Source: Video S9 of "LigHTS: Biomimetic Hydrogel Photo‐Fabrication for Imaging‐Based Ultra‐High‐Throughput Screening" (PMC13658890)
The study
The authors use light to form thin, soft gelatin-methacrylate hydrogels, flat or grooved, inside standard multiwell plates, and culture human cells on them for imaging.

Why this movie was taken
It is a single-plate trial of a drug assay. HT1080 human fibrosarcoma reporter cells were filmed by confocal every 15 min for 12 h. Green: tubulin; gray: actin; cyan and magenta: nuclear cell-cycle reporters for G1 and S/G2/M. Outlines and coloured lines appear to be cell segmentation and migration tracks; track colour probably marks identity only. Columns: PP2 (Src-family signalling), mibefradil (calcium), nocodazole (microtubules), Y-27632 (ROCK), DMSO vehicle, 5 µM cytochalasin D. Top two rows: flat gel; bottom two: gel with 60 µm pitch grooves (groove axis taken as vertical in the analysis). Within each pair, lowest dose is above highest: 0.1/10, 0.3/10, 0.01/1 and 0.3/30 µM for the four drugs. Controls have no dose series; only their upper panels are labelled +FBS, so serum in the lower ones is unsure. Scale bars probably 100 µm, as in the matching figure.

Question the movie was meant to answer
How do cell shape, movement, number and cell-cycle state compare across treatments, doses and gel surfaces?

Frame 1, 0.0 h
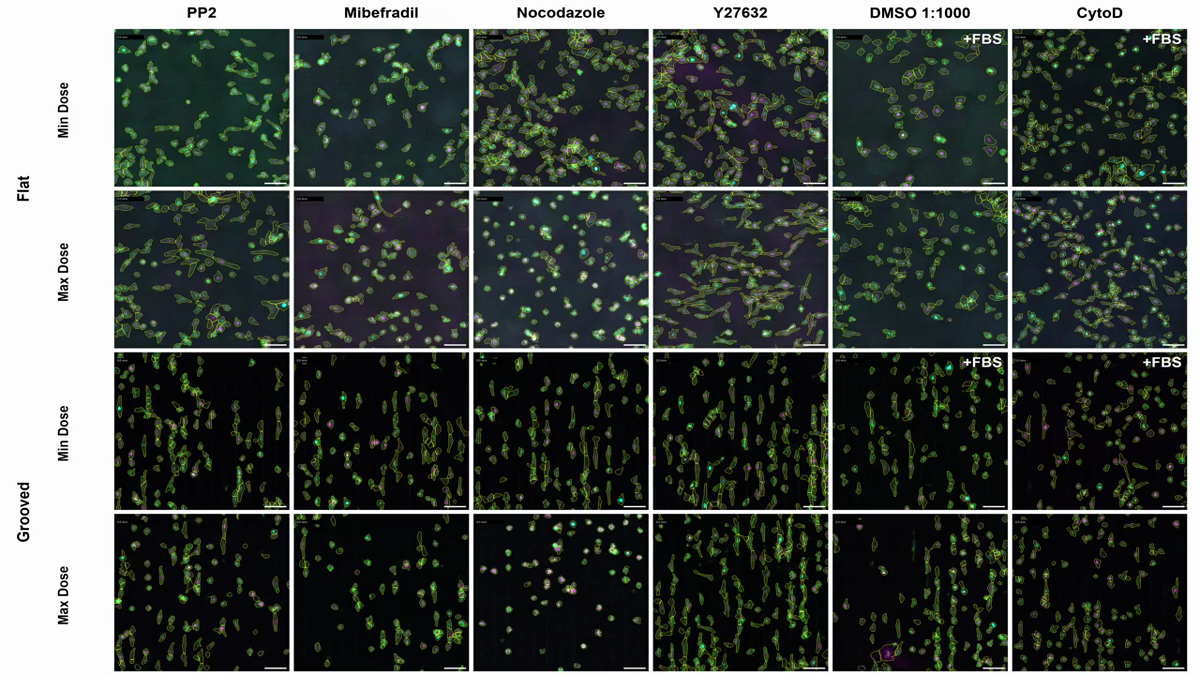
HT1080 fibrosarcoma cells move by coupling actin-driven protrusion and integrin adhesion to actomyosin contraction that pulls in the rear, while microtubules stabilise the long axis and restrain RhoA. Src-family kinases turn over adhesions, ROCK drives myosin contraction, and calcium influences both motility and cycling. The drugs hit these parts one by one, on flat gel and on grooves that offer the cells a direction.

The cells are attached, and several treatments already differ at this first frame, so drug exposure probably began before imaging. In DMSO on grooves, many cells are elongated and lined up end to end along the groove axis, which is contact guidance; on flat gel they are polygonal with no strong shared direction. At the highest nocodazole dose nearly all cells are compact and round on both surfaces, and alignment is lost. Microtubule loss probably released RhoA activators, as microtubule disassembly does in other cells (PMC7399486), and raised contractility; mitotic arrest alone would need hours to collect so many cells. With high Y-27632 the cells are long and slender even on flat gel, as expected when weak contractility leaves tails unretracted. Cytochalasin D cells have not collapsed: many are still extended, most clearly in the lower wells, where those on grooves partly follow the axis; in the upper wells more are already compact. The drug has therefore probably acted only briefly. Many high-dose mibefradil cells are also compact on both surfaces. Both nuclear reporters appear, so cycling is unsynchronised. Starting density varies between wells, so counts must be judged against each well's own start.

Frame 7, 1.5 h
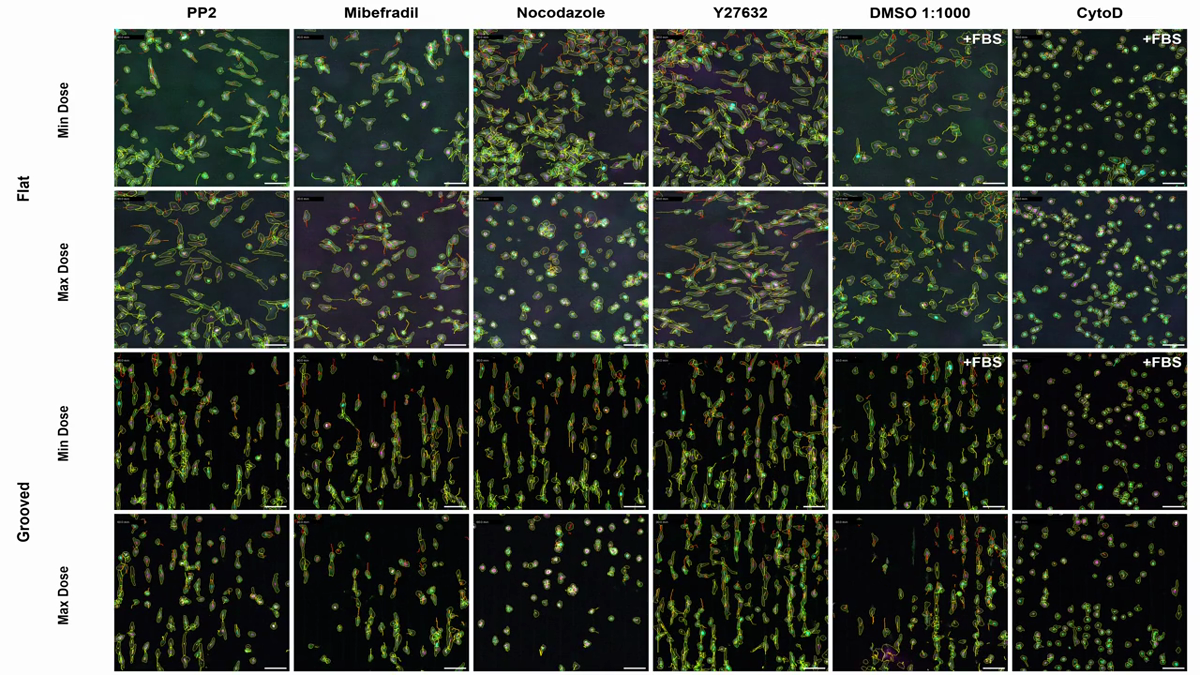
Cells with working actin and microtubules are now migrating, and the grooves turn that movement into travel along one axis. In DMSO, low-dose nocodazole and both Y-27632 doses, tracks on grooves run mostly along the groove axis, while on flat gel they point many ways. Long Y-27632 cells still advance, so protrusion can carry them with ROCK inhibited.

Cytochalasin D cells do the opposite: they retract toward small, compact bodies on both surfaces and leave almost no tracks. The drug caps actin barbed ends, so protrusions cannot be renewed and the remaining actomyosin probably pulls the edges in. Most cells in the upper wells are now compact, but the lower wells, which began with more extended cells, still hold many with unretracted tails, so the collapse is under way there rather than finished.

High-dose nocodazole cells also stay nearly in place; on flat gel some spread into broad, irregular shapes without a long axis, about a quarter larger in outline than at the start, which fits lost polarity rather than lost adhesion. High-dose mibefradil cells, many initially compact, elongate and move, on grooves into the groove axis; high-dose PP2 cells on grooves also lengthen. They may be recovering from handling, still finishing spreading, or adapting to the drug.

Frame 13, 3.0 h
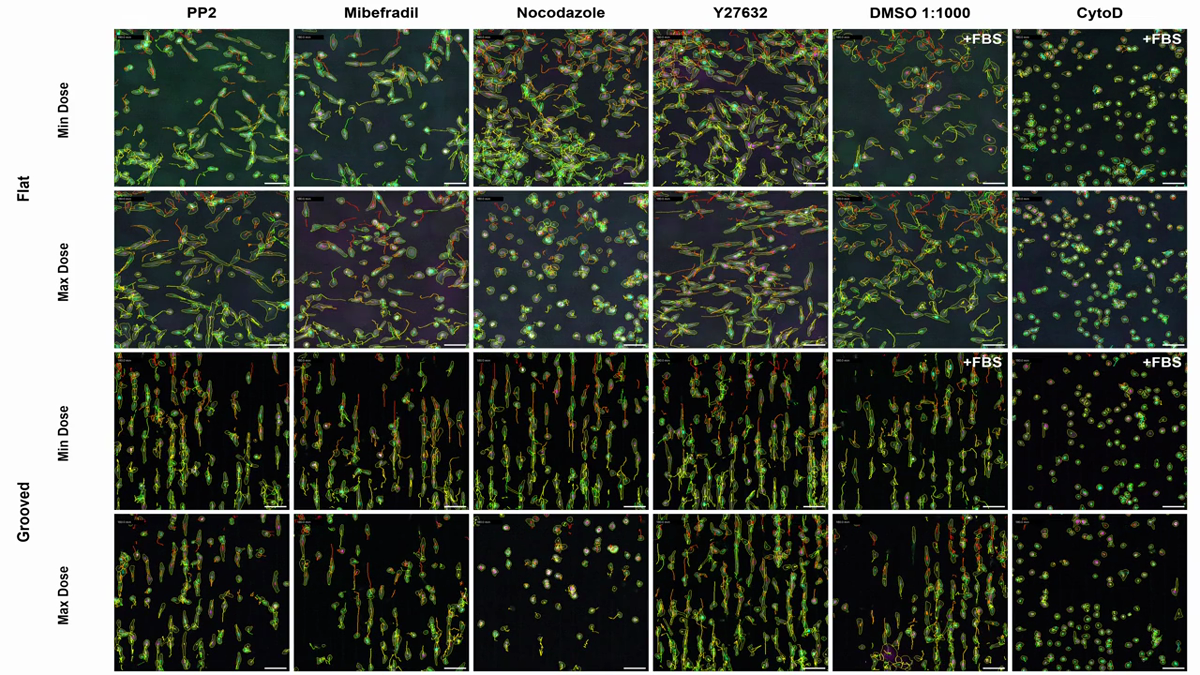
The motile cells keep their polarity long enough for short steps to add up into directed travel. In DMSO on grooves, tracks lengthen mostly within the same lanes, whereas on flat gel they bend and point many ways. The grooves therefore seem to limit sideways movement, probably by favouring adhesions and protrusions along one axis; the frames do not show that cells move faster there.

High-dose Y-27632 cells on flat gel stay slender, and many travel along their own long axes. Many happen to share an orientation, so neighbour alignment or a slight bias in the gel could contribute. High-dose PP2 cells also keep migrating on flat gel, so this exposure has not stopped movement; residual Src-family activity or other kinases may sustain adhesion turnover.

Cytochalasin D cells in the lower wells have now pulled in most of their remaining tails, and those on grooves have lost their axial alignment, so nearly all cells on both surfaces are compact and nearly stationary. The delay of one to three hours fits gradual retraction of extensions that can no longer be rebuilt. High-dose nocodazole cells still lack a long axis. Some leave short tracks on both surfaces, perhaps from shape fluctuations without sustained polarity; on grooves one such track runs along the axis, while others do not.

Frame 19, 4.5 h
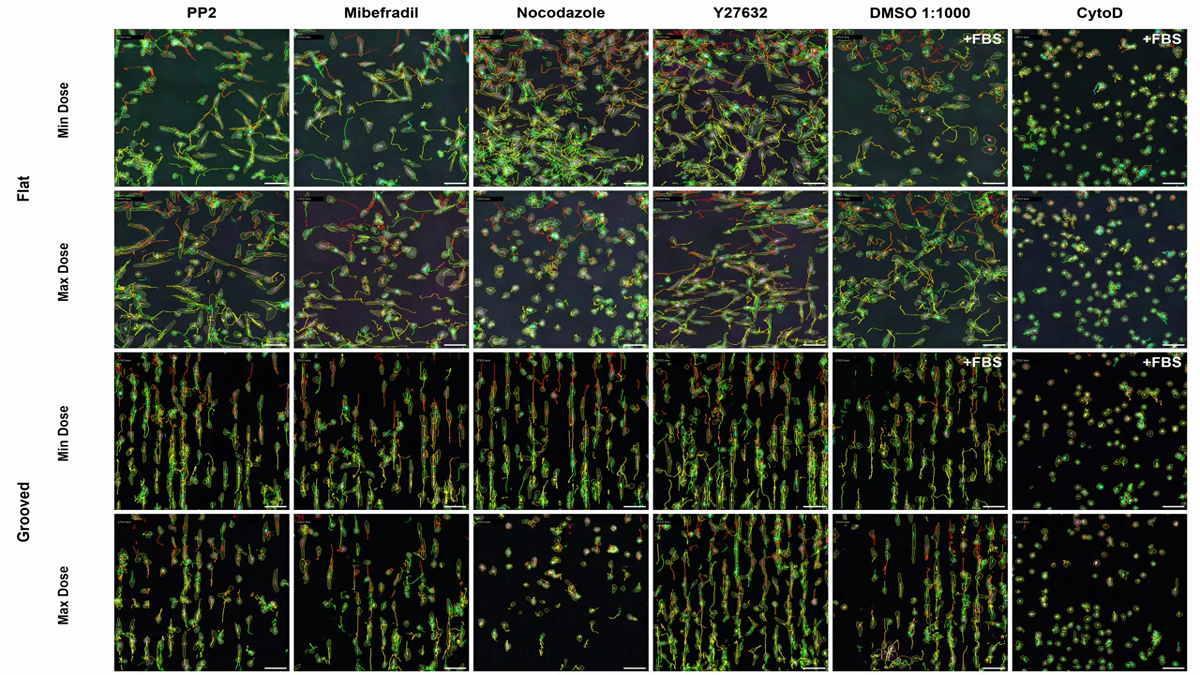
The treatments now separate the actin engine of migration from the microtubules that steer it. Most cytochalasin D cells remain compact with almost no displacement on either surface, whereas many high-dose nocodazole cells on flat gel add short, crooked steps. Actin can therefore still move these cells a little, but without microtubules they probably cannot keep one front long enough for the steps to add up. On grooves, a few of their short tracks run along the groove axis while others cross it or curl. The grooves thus seem to bias even cells without a long axis, but weakly.

Low-dose nocodazole cells keep extending tracks along the grooves, probably because enough microtubules survive to maintain a front and rear. High-dose Y-27632 cells also stay slender and advance, mostly along their long axes on flat gel. Cells at high mibefradil and PP2 still migrate on flat gel, so neither drug has produced a delayed arrest.

Cell number shows no clear drug-related change; 4.5 h is short for proliferation to emerge. One tangle of tracks in lower grooved DMSO probably reflects segmentation of a bright patch, not wandering cells.

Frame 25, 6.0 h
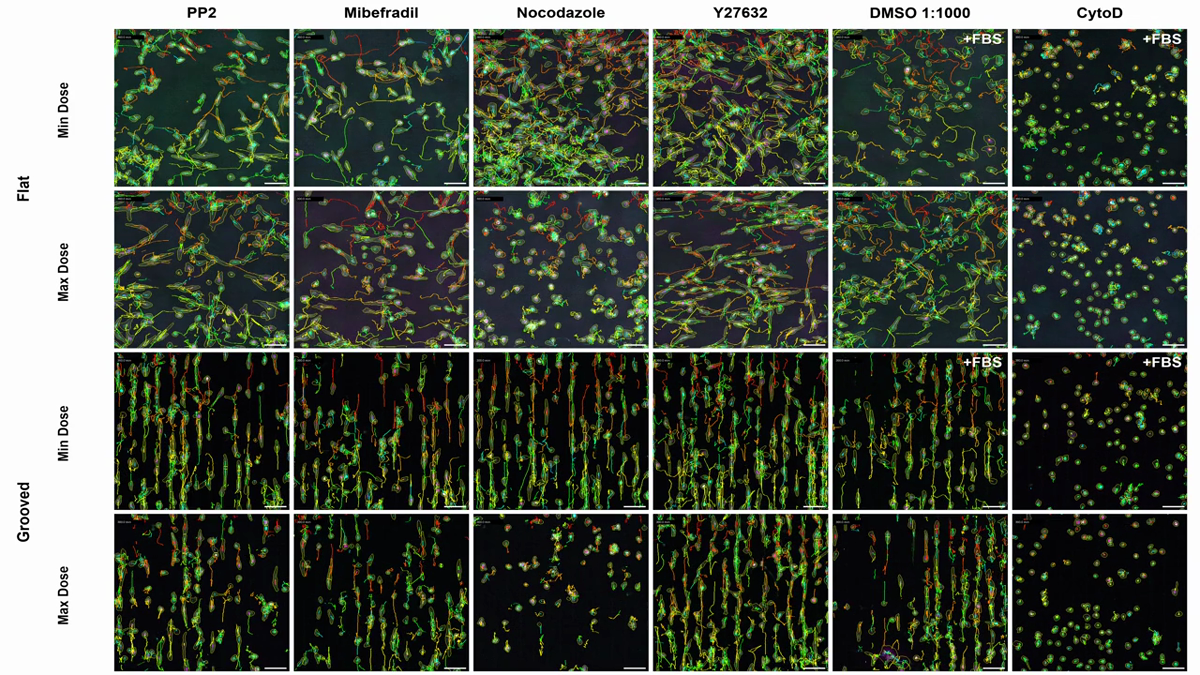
Most responses have settled: each drug keeps the migration mode it imposed earlier, with no clear recovery or delayed failure. In DMSO, low-dose nocodazole and both Y-27632 doses, cells on grooves keep lengthening their tracks mainly along the groove axis. Some tracks bend sideways, notably at low Y-27632 and mibefradil, so the grooves appear to bias movement without fully confining it.

High-dose Y-27632 cells on flat gel remain slender and mostly share an orientation, but one long cell lies across its neighbours. Any directional bias in that gel is therefore not absolute, and alignment between neighbours remains possible.

Most cytochalasin D cells stay compact and in place without obvious loss, so enough adhesion survives to hold them. A few now leave short tracks on both surfaces, many inside clumps, where contact, drift or swapped identities could displace them as well as weak residual motility. High-dose nocodazole cells still make only short, crooked excursions on flat gel, and several neighbours there have packed into a small dense group. On grooves they show no restored elongation and only a few short tracks along the axis.

Newly coloured tracks appear in several wells, but division, cell entry and broken tracking cannot be separated here.

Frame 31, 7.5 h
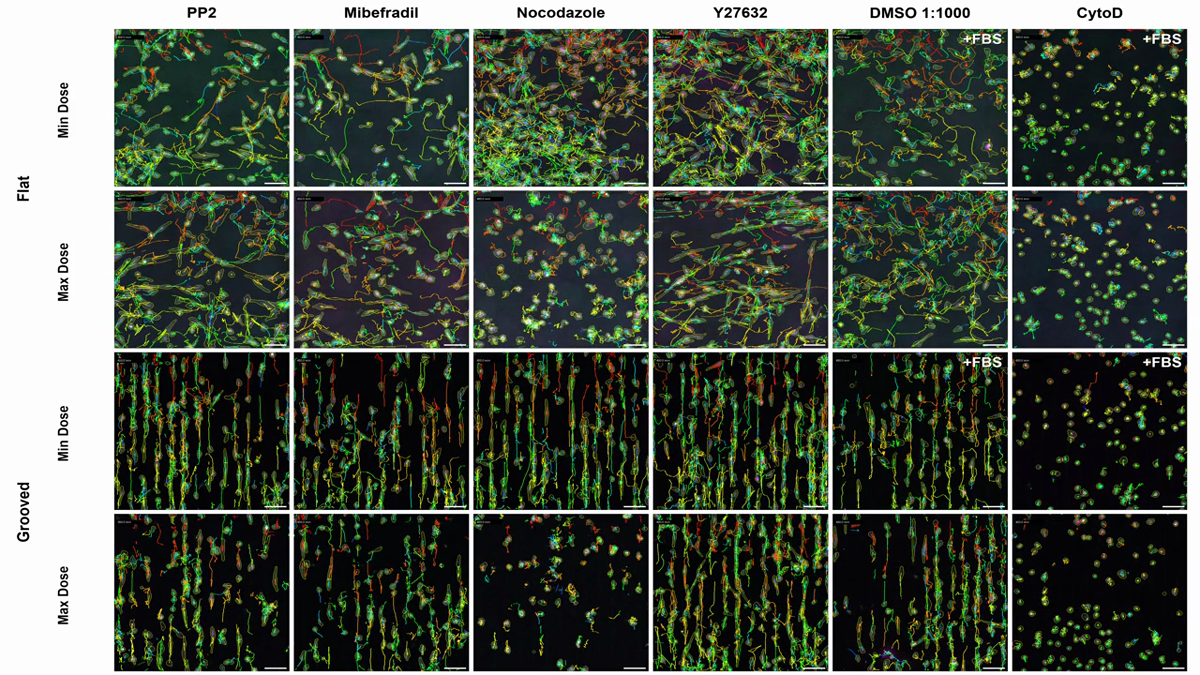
The motile cells keep adding displacement in the modes set earlier, so the drug effects remain stable. In DMSO, low-dose nocodazole and both Y-27632 doses, grooved tracks lengthen mainly within existing lanes. This gradual extension fits repeated protrusion and adhesion along one axis.

High-dose nocodazole cells on grooves remain compact, and a few short tracks continue along the groove axis although most cells travel little. In another cell type on aligned lines, nocodazole likewise rounded the cells while their adhesions still followed the lines (PMC6226003), so a local bias may outlast elongation. Several neighbours on these grooves have now merged into one tight cluster, which poorly polarised cells may be unable to leave. On flat gel their paths stay short and crooked, and the dense group stays together. Mitotic arrest could by now add to the rounded population, but the overlays hide the nuclear reporters too much to tell.

In high-dose Y-27632 on flat gel, the long cell lying across its neighbours keeps that orientation, so weak contractility can preserve an extended axis without neighbour alignment. Most cytochalasin D cells remain attached and nearly stationary; a few add short tracks while still compact, so displacement has not brought back an extended shape.

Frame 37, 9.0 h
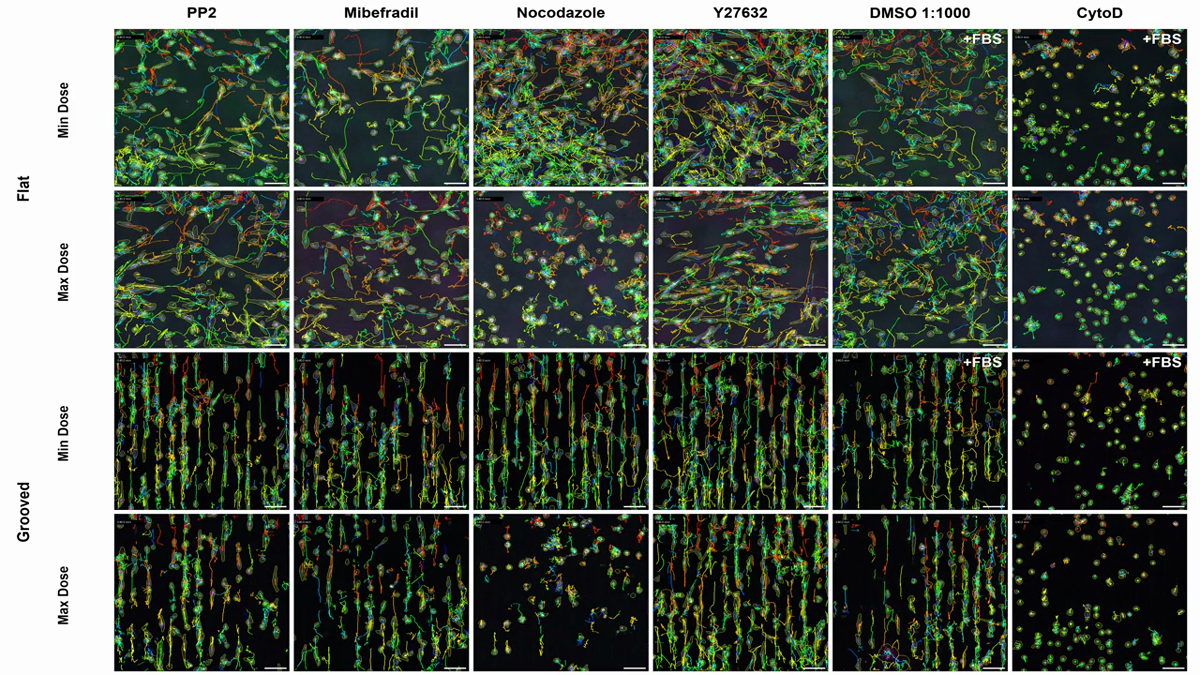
The cells remain in the migration modes set earlier, with no clear recovery or late failure at any dose. Motile cells keep adding displacement: on grooves in DMSO, low-dose nocodazole and both Y-27632 doses, it is mostly along the groove axis, while DMSO cells on flat gel still turn often. High-dose Y-27632 cells on flat gel stay slender, so weak contractility is still compatible with sustained protrusion.

What grows most is the number of newly started tracks, notably in flat lower DMSO and low-dose Y-27632, with few in grooved cytochalasin D. Division could contribute, and actin loss is known to block cytokinesis, but moving cells also enter the field and cross one another, which breaks tracks. The contrast is therefore not a measure of proliferation.

In high-dose nocodazole on grooves, the tight cluster persists, with newly started tracks tangled inside it. Two or so single compact cells outside it travel along the axis for more than their own length, while most neighbours travel little and without a shared direction. Guidance therefore remains weak without microtubules, but it is not absent.

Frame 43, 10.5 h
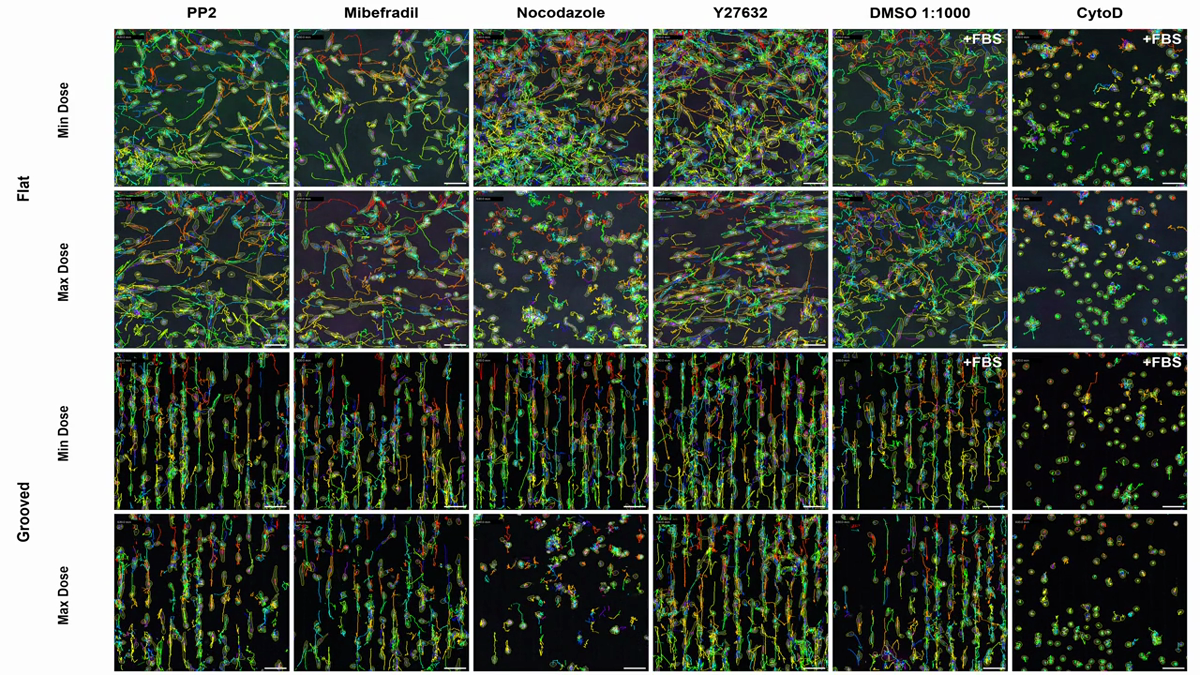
Most cells keep the migration modes set earlier, but in high-dose nocodazole on flat gel a group of poorly polarised cells is compacting. The neighbours, already touching in an open group, draw into a rounder, brighter cluster roughly 100 µm across over the first part of the interval, and it then persists. Short, crooked steps can bring neighbours into contact, and without a stable front and rear the cells probably cannot pull apart again. Cell-cell adhesion could hold them, although crowding or failed divisions could look similar under the overlays. A similar cluster persists on the grooves, so the gathering is not peculiar to one surface, though two groups in one plate cannot prove that microtubule loss causes it.

Beside the flat cluster, a few cells instead draw out into thin, curved shapes. Actin-driven extension can therefore still stretch some cells at this dose, perhaps while one end stays attached; their bending outlines do not make a stable migration axis. DMSO, low-dose nocodazole and both Y-27632 doses still add displacement mainly along the groove axis, with sideways crossings at low Y-27632. High-dose Y-27632 cells on flat gel stay slender, so ROCK inhibition shows no visible recovery. Most cytochalasin D cells remain compact and nearly stationary.

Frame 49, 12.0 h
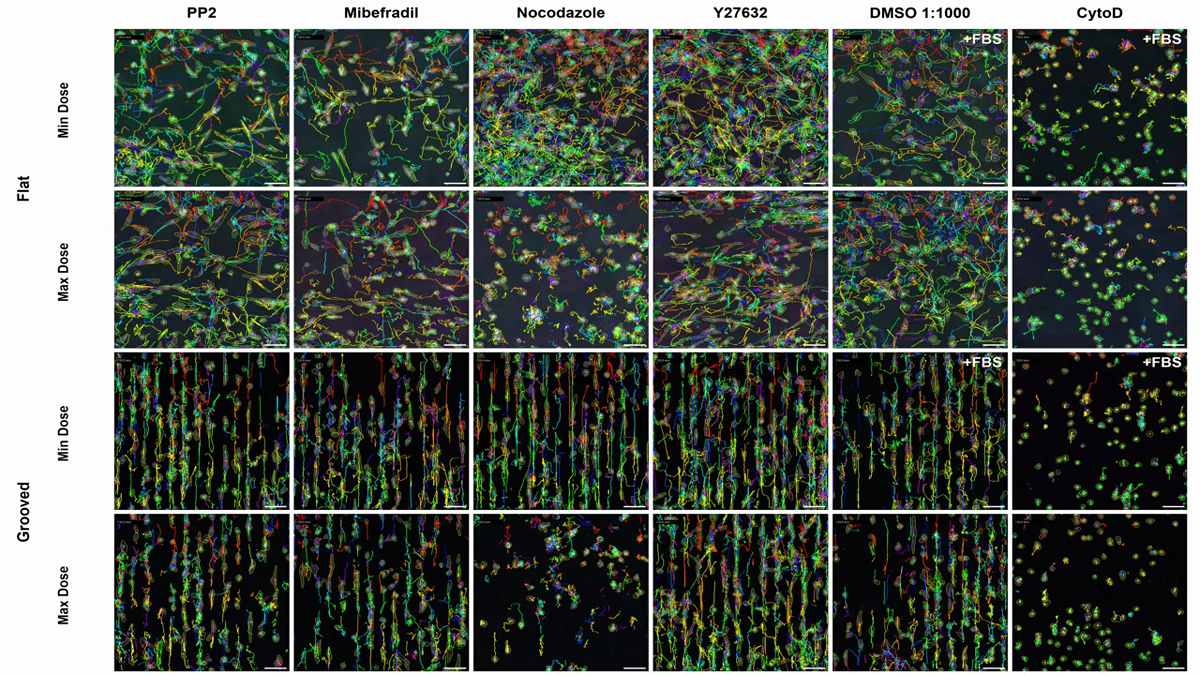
The cells end the film in the migration modes they took up early, so each drug's main effect lasts through 12 h without visible recovery or late collapse. On grooves, PP2 and mibefradil cells at both doses still add displacement mostly along the groove axis, as DMSO cells do. Contact guidance therefore tolerates these exposures, as it tolerates ROCK inhibition, although target inhibition was not measured here.

In high-dose nocodazole, the clusters on both surfaces stay together while nearby cells make only short excursions. Their persistence makes a chance crossing less likely, but adhesion, failed division and poor escape remain possible. On flat gel a few cells are still drawn out into thin, curved shapes that bend from frame to frame, so they extend without keeping a direction. On grooves most cells are still compact, with only a few short tracks along the axis. Most cytochalasin D cells remain compact, attached and near where they began. A few have left short tracks in every well, on both surfaces, so the block of travel is strong but not complete; this is consistent with a continuing need for actin turnover.

Newly started tracks keep accumulating among motile cells, but overlays and broken tracks leave proliferation and cell-cycle effects unresolved.

